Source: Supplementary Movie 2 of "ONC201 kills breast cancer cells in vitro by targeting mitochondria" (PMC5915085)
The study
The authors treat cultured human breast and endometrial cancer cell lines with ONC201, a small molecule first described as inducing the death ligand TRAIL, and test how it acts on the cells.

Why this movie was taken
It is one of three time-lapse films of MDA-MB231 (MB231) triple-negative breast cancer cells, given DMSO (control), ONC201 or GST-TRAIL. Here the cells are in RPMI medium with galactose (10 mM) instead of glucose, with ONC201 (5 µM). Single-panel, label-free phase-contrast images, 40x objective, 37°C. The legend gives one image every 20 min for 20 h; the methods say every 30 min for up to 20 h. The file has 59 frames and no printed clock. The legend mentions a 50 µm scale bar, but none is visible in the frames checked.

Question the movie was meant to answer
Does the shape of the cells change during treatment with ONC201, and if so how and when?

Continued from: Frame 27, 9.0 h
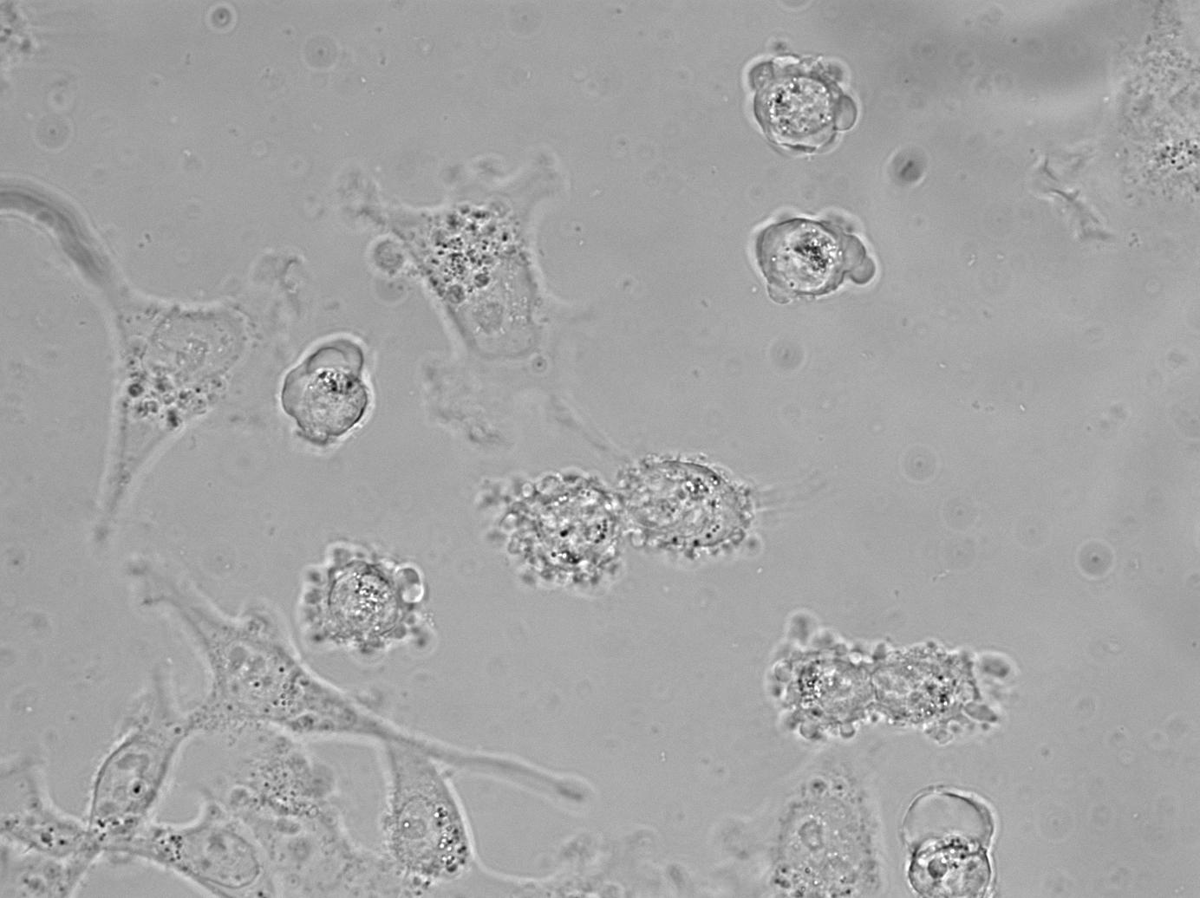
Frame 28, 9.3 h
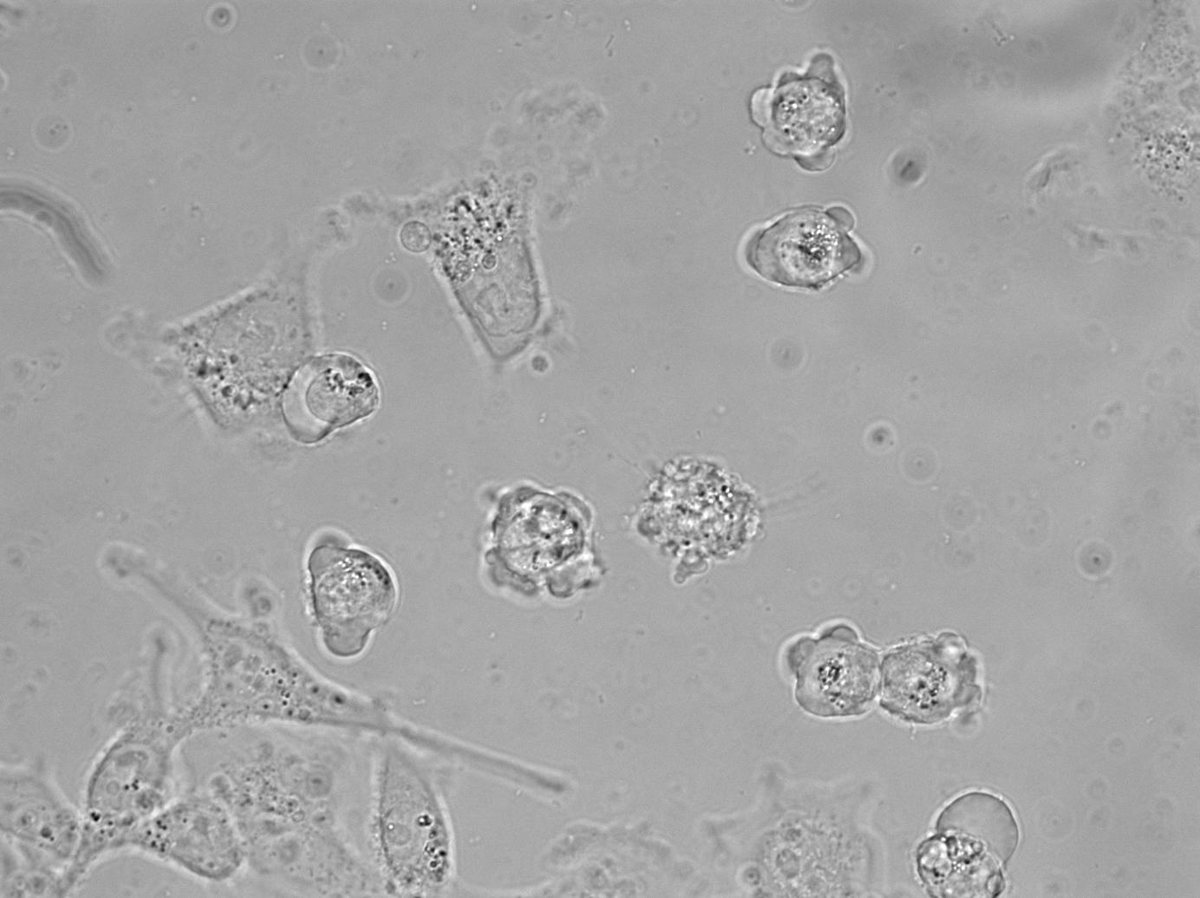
The dying cells now share one sequence: start times differ, but the step from many small blebs to a few broad bulges follows at a similar delay. The lower cell of the left group, the left member of the central pair and the lower-right pair all began contracting around 8.6 h, and all have lost their dense fringe by 9.3 h. The middle cell took about as long, whereas the central pair's right cell, which began later, is still covered in small blebs. This suggests that an internal programme runs on its own clock once triggered. The middle cell's bulges now form one clear crescent around its compact body, consistent with the membrane peeling from the cortex over a larger area. The central pair has also lost contact.

No new cell starts blebbing. The large-vesicle cell on the left releases its tail and moves rightward against the middle cell. The sphere-bearing cell withdraws its lower lamella while keeping ruffles above, which favours crawling, although early contraction remains possible. The lower-left cells stay spread.

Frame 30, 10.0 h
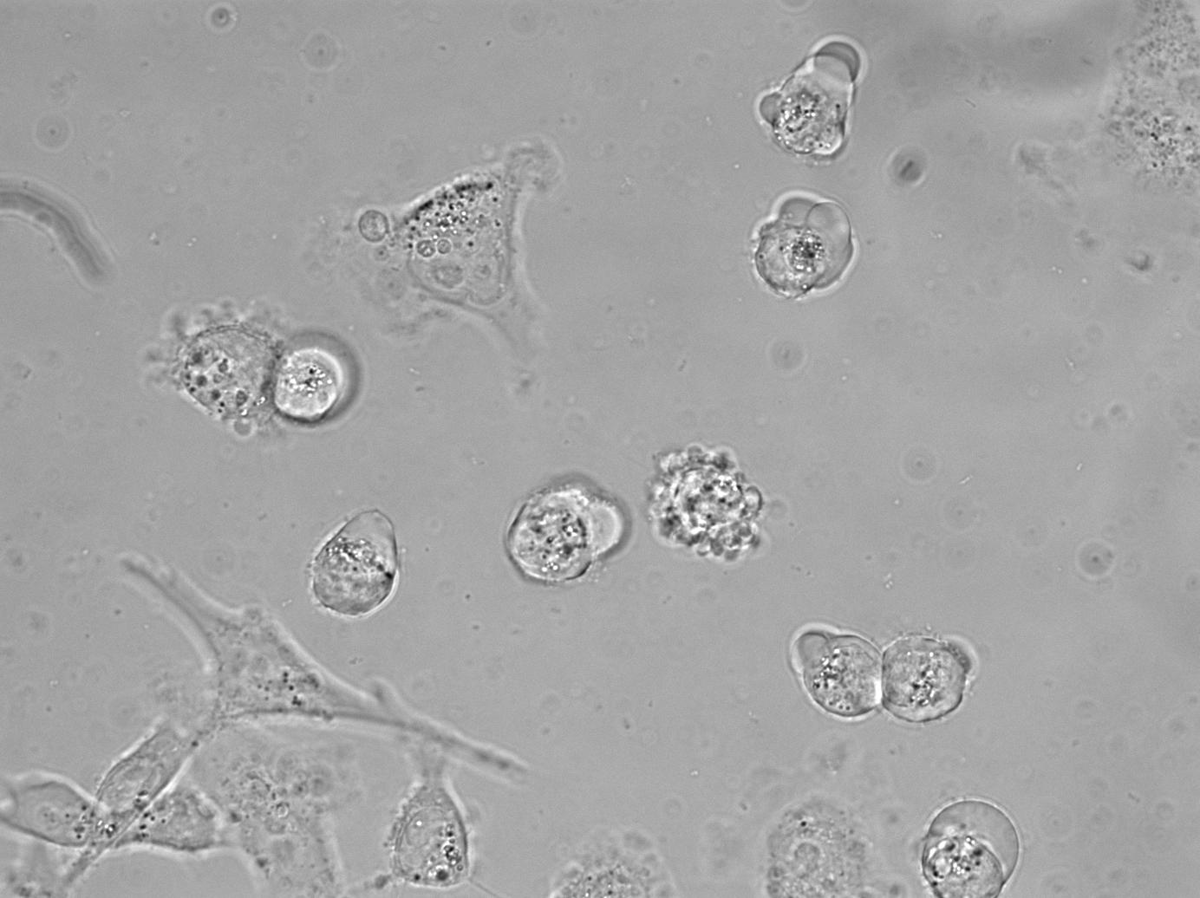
The large-vesicle cell on the left now dies too, so all three cells still in the left group have been affected. At 9.3 h it was broad; by 9.7 h it narrows toward a trailing process, and by 10.0 h it is a compact body with a knobbly fringe, so its recent movement did not signal escape.

The middle cell's clear bulge shifts around its body, then the cell becomes smooth and refractile and sits in a different focal plane, probably because it is detaching. Broad bulges also relocate on the upper-right spheres and the left group's lower cell. Residual contractility or rolling could explain this, so my suggestion that such blebs can no longer retract was too strong. The central pair's right cell still carries a dense cluster of blebs about an hour after onset, which weakens the fixed-delay idea.

The sphere-bearing cell, once part of the left group, spreads a new lamella, favouring crawling over contraction. In the lower-left group, a cell touching the lower daughter has drawn in its long body and rounded, and the lower-edge spread cells draw in their margins, possibly early contraction.

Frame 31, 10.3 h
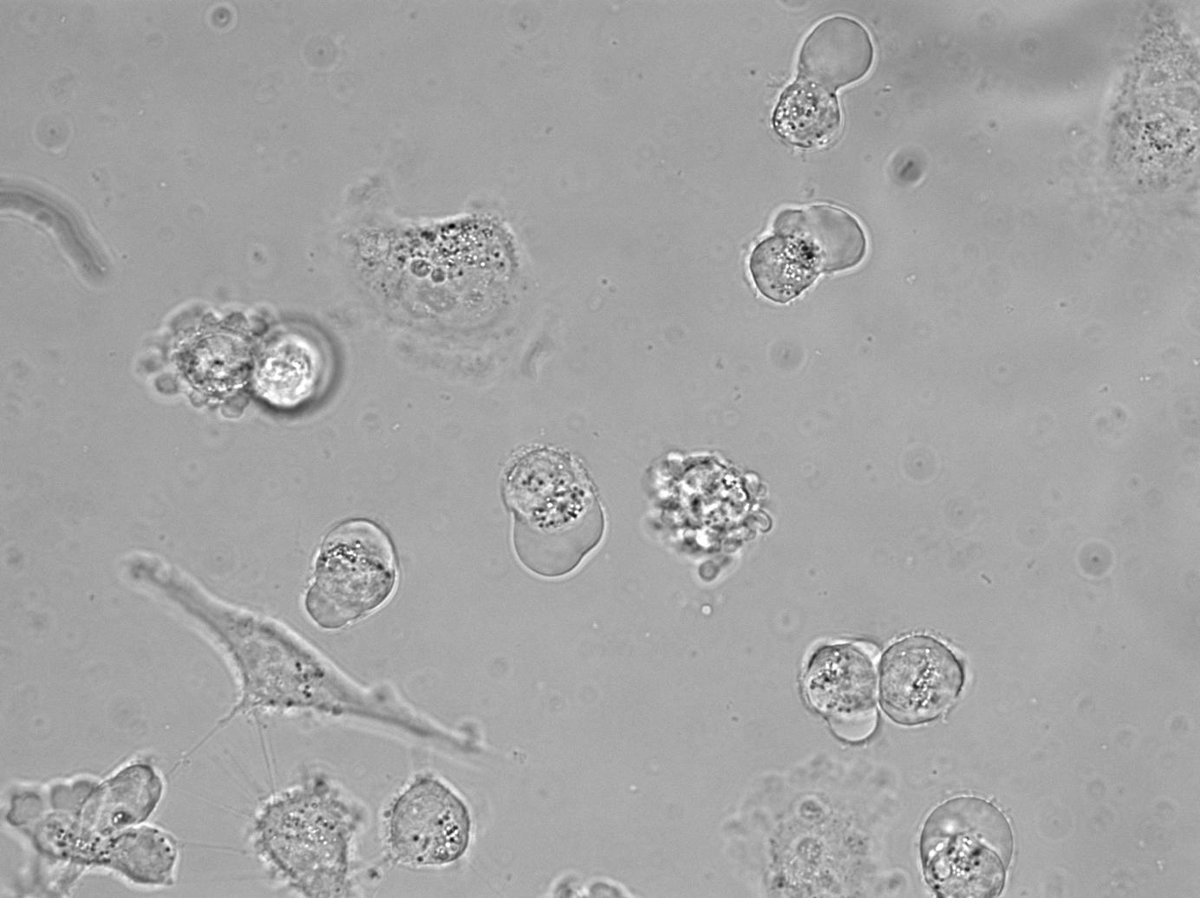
The lower-left group, until now most of the survivors, enters the same contraction. The broad cell beneath the long spindle pulls in to a compact, knobbly body within one frame interval, leaving taut retraction fibres where adhesions still hold. The lower daughter of the early division and the two cells touching it shorten into lobed, rounded bodies, and the adjacent upright cell rounds up. The spindle above them is the other daughter, the one with the long process. It stays elongated, though its right-hand process shortens, so it may be next or simply retracting. Sister cells are therefore not contracting in step.

Among cells hit earlier, the uppermost sphere becomes a dumbbell: one clear bulge has grown as large as the granular body, with a narrow neck between them. The central pair's left member also has a larger granule-free bulge. Probably the contracted cortex traps organelles while fluid cytoplasm flows out or water enters; swelling from ion-pump failure remains possible.

The large-vesicle cell's fringe coarsens into rounded blebs, while the central pair's right cell still blebs densely. The sphere-bearing cell has lost its pointed processes but remains spread, without clear apoptotic blebbing.

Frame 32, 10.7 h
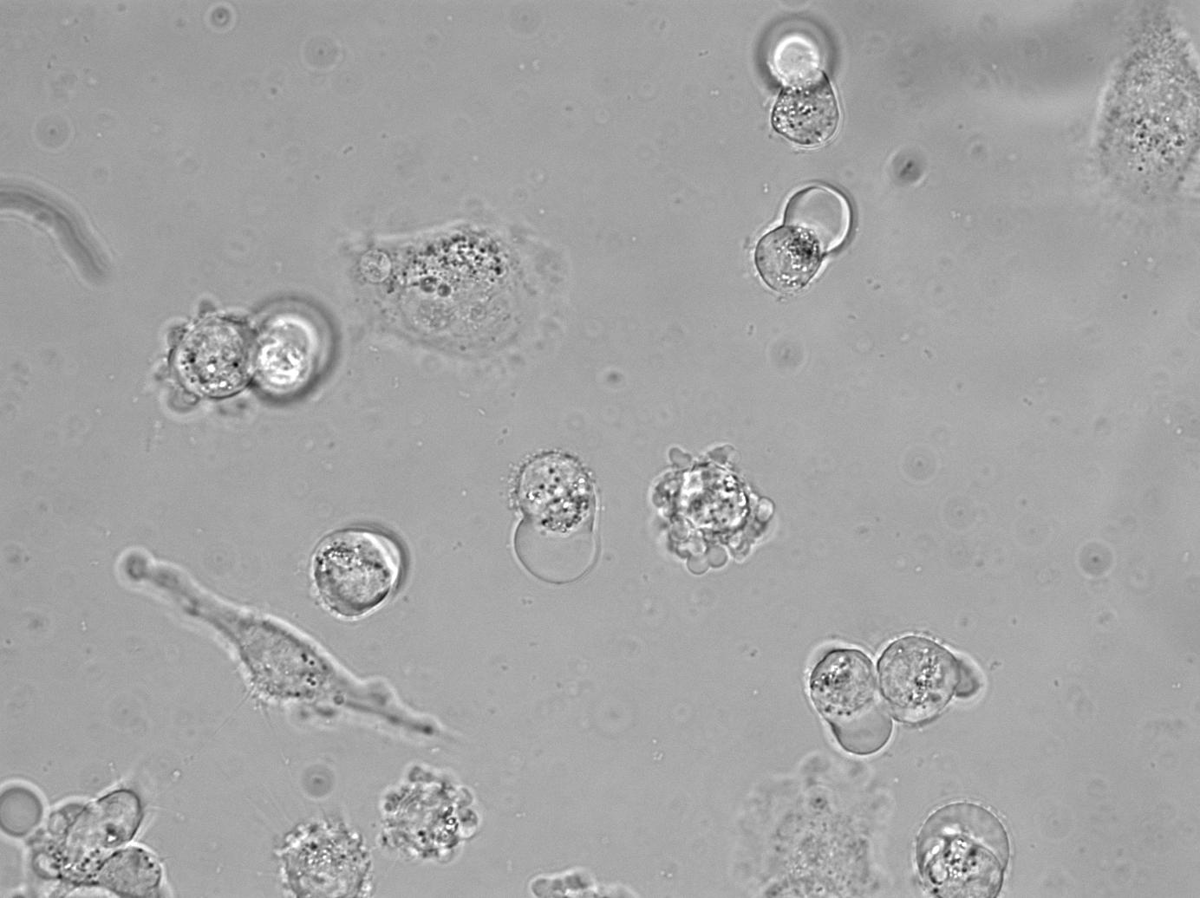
Contraction keeps recruiting cells in the lower-left group while earlier victims pass into blistering. The upright cell that had only rounded up at 10.3 h is now covered in blebs, and its broad neighbour pulls in further. The long spindle narrows, its tips become knobbly and fine fibres line its lower side, probably as its adhesions begin to fail, but it has not rounded.

The large-vesicle cell has already lost most of its fringe, about 0.7 h after onset, whereas the central pair's right cell is only now reducing its dense cluster to fewer, separate blebs after about 1.7 h. Timing thus varies between cells, although the order is similar.

In the central pair's left member, the bulge now looks almost like the medium but has not changed size. Diluted cytoplasm could do this, but so could the bulge changing height, because its phase contrast depends on focus. The lower-right pair still forms and enlarges bulges.

The sphere-bearing cell extends a lamella, so it still resists; the upper-right edge cell narrows, perhaps retracting early.

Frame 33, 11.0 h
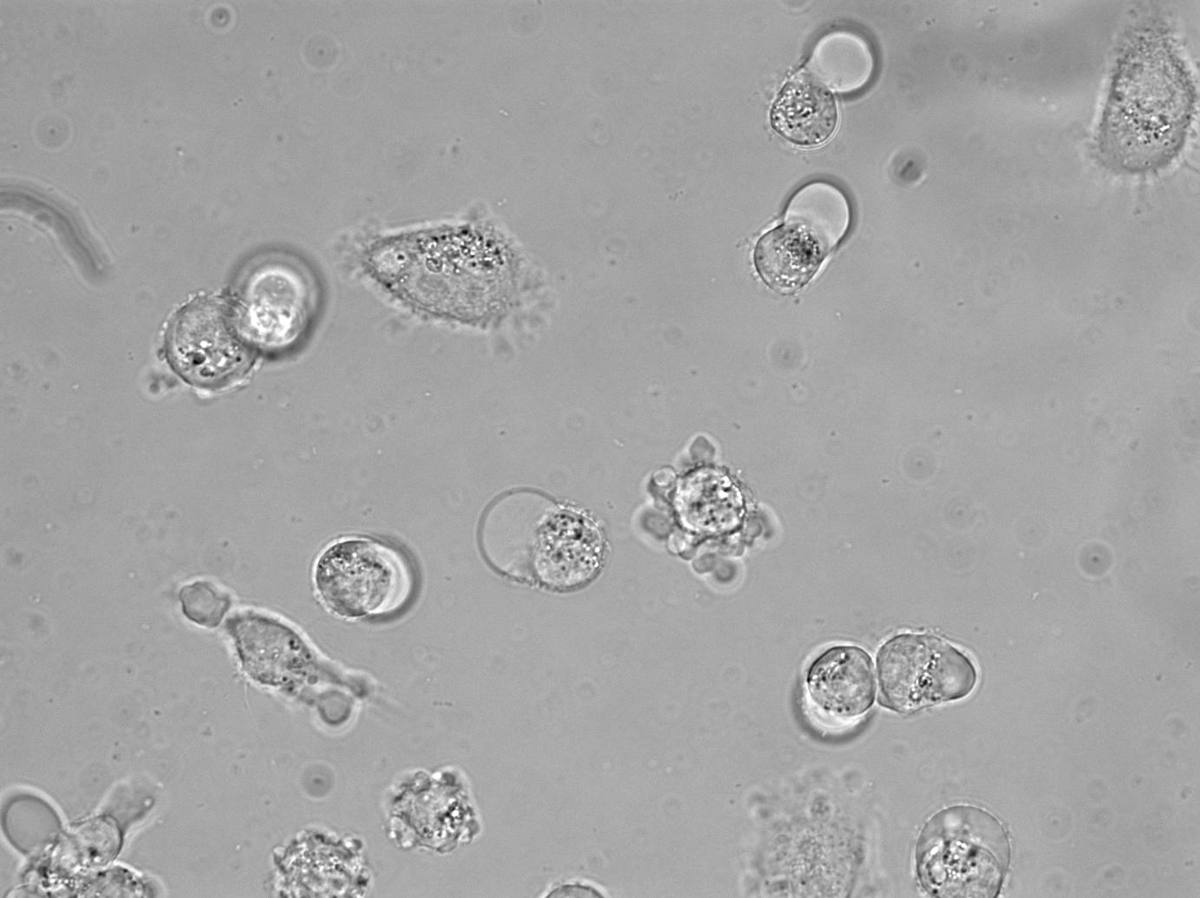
Contraction now reaches the last well-spread cells. The long spindle, only knobbly at its tips at 10.7 h, shortens sharply within one frame interval and ends in swollen bulbs at both tips, so adhesion is failing as the cortex contracts and pushes cytoplasm into the processes. This daughter therefore contracts about 0.7 h after its sister. The sphere-bearing cell, which I called resistant, draws its lamella into a tapered body with frayed, fibre-like remnants along its edge. This is probably early contraction, although it has no clear blebs and could still respread. The upper-right edge cell also narrows, with short retraction fibres at its lower end.

Cells hit earlier progress. The large-vesicle cell loses nearly all its blebs, and the central pair's right cell shrinks to a compact core with fewer, larger, petal-like blebs. Its former partner's pale bulge moves from below to the left side and looks larger, by rolling or by water entering a weakly supported membrane. In the lower-left group, smooth bulges grow around the lower daughter and its neighbours.

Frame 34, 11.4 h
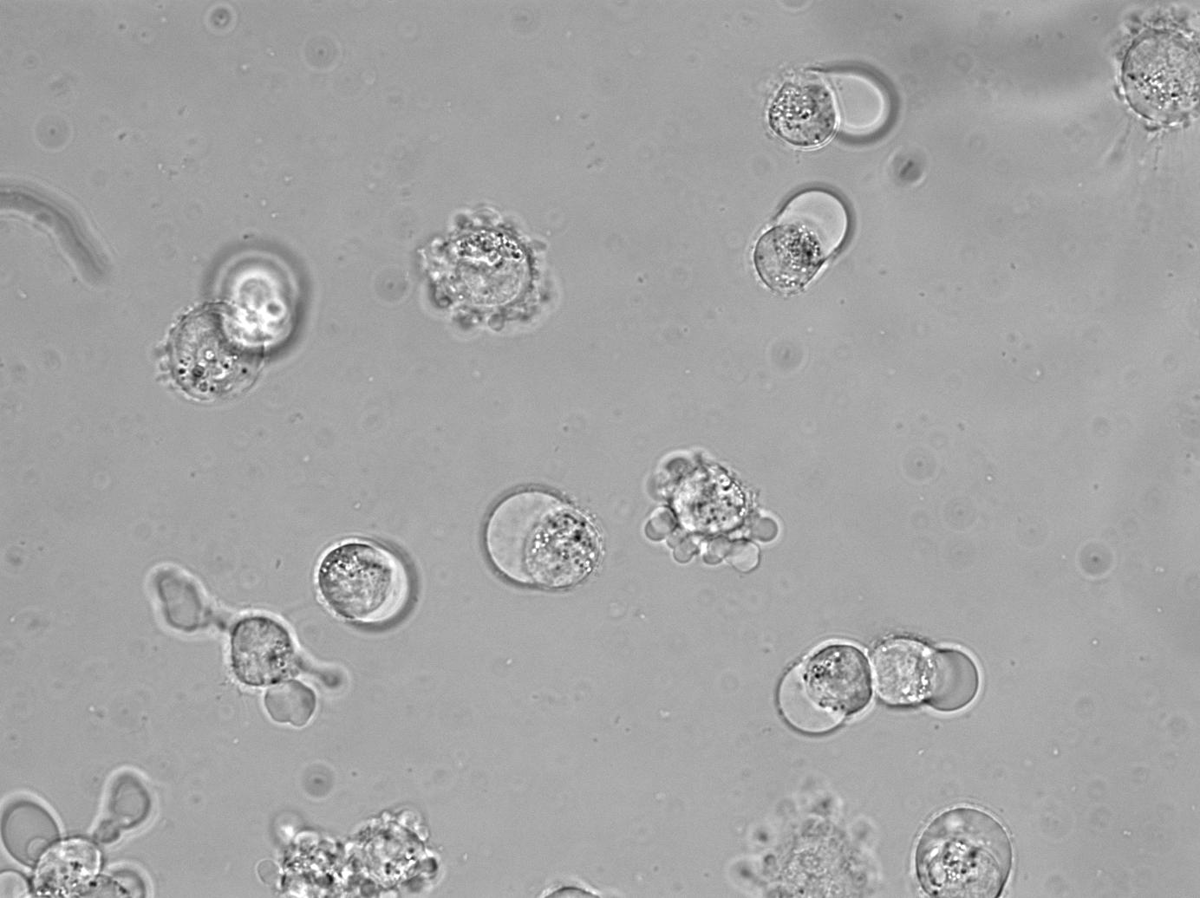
Death contraction has now reached the last two holdouts, so no cell in full view remains spread. The sphere-bearing cell goes from a tapered body to a rounded one ringed by blebs within one interval, which confirms that its fraying at 11.0 h was early contraction. The upper-right edge cell rounds up with a fringe of small blebs, leaving retraction fibres at its old lower end. About four hours separate the first and last onsets, which suggests variable thresholds rather than true resistance.

The former spindle contracts to a compact core, with smooth bulbs on narrow necks, probably cytoplasm squeezed into its old processes. The lower-right pair's bulges become distinct from their granular bodies, and the uppermost cell's bulge swings to its side without bursting. In the central pair's left member, the bulge now looks brighter than the medium without enlarging, so its contrast follows its height above the focal plane and says little about dilution. Two blebbing lower-left cells come together, perhaps drawn by residual tethers.

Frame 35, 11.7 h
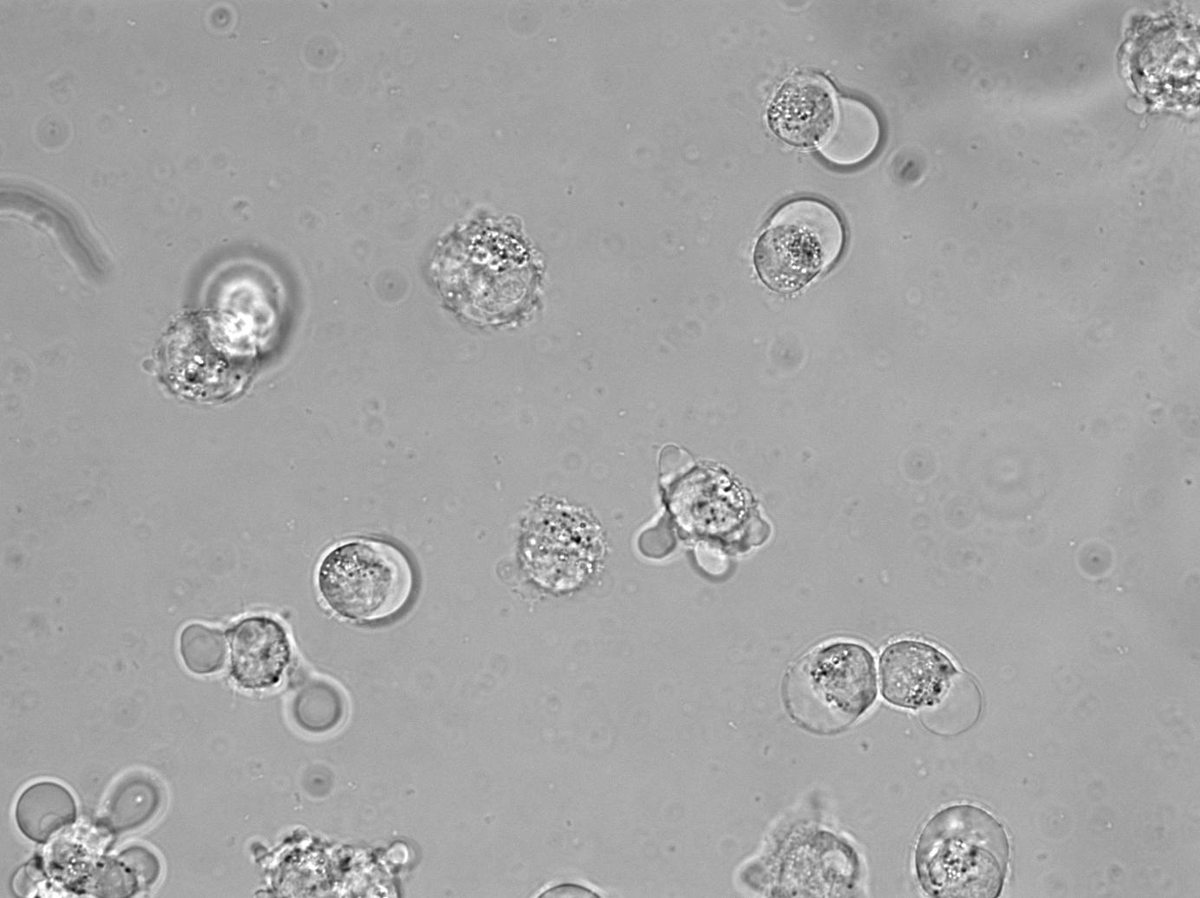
Dying cells now begin to lose membrane integrity. The central pair's left member had a large, smooth bulge at 11.4 h; by 11.7 h it is gone, leaving a ragged granular body and small thin-walled remnants. The bulge most likely burst and spilled its cytoplasm, the end point of necrosis, about 3 h after blebbing began. Collapse back into the cell cannot be ruled out without a permeability dye.

The lower-right pair keeps both bulges. The right member's bulge looks dense at 11.4 h and thin-rimmed at 11.7 h, but it has also swung to a new side of its cell, so rolling to another height could explain the paling without any leakage.

Later cells still remodel. The central pair's right cell replaces its petals with a few broad bulges, probably by merging, and the former spindle redistributes cytoplasm among its bulbs. The sphere-bearing cell's fringe shortens, while the upper-right edge cell loses most of its retraction fibres and bulges more coarsely.

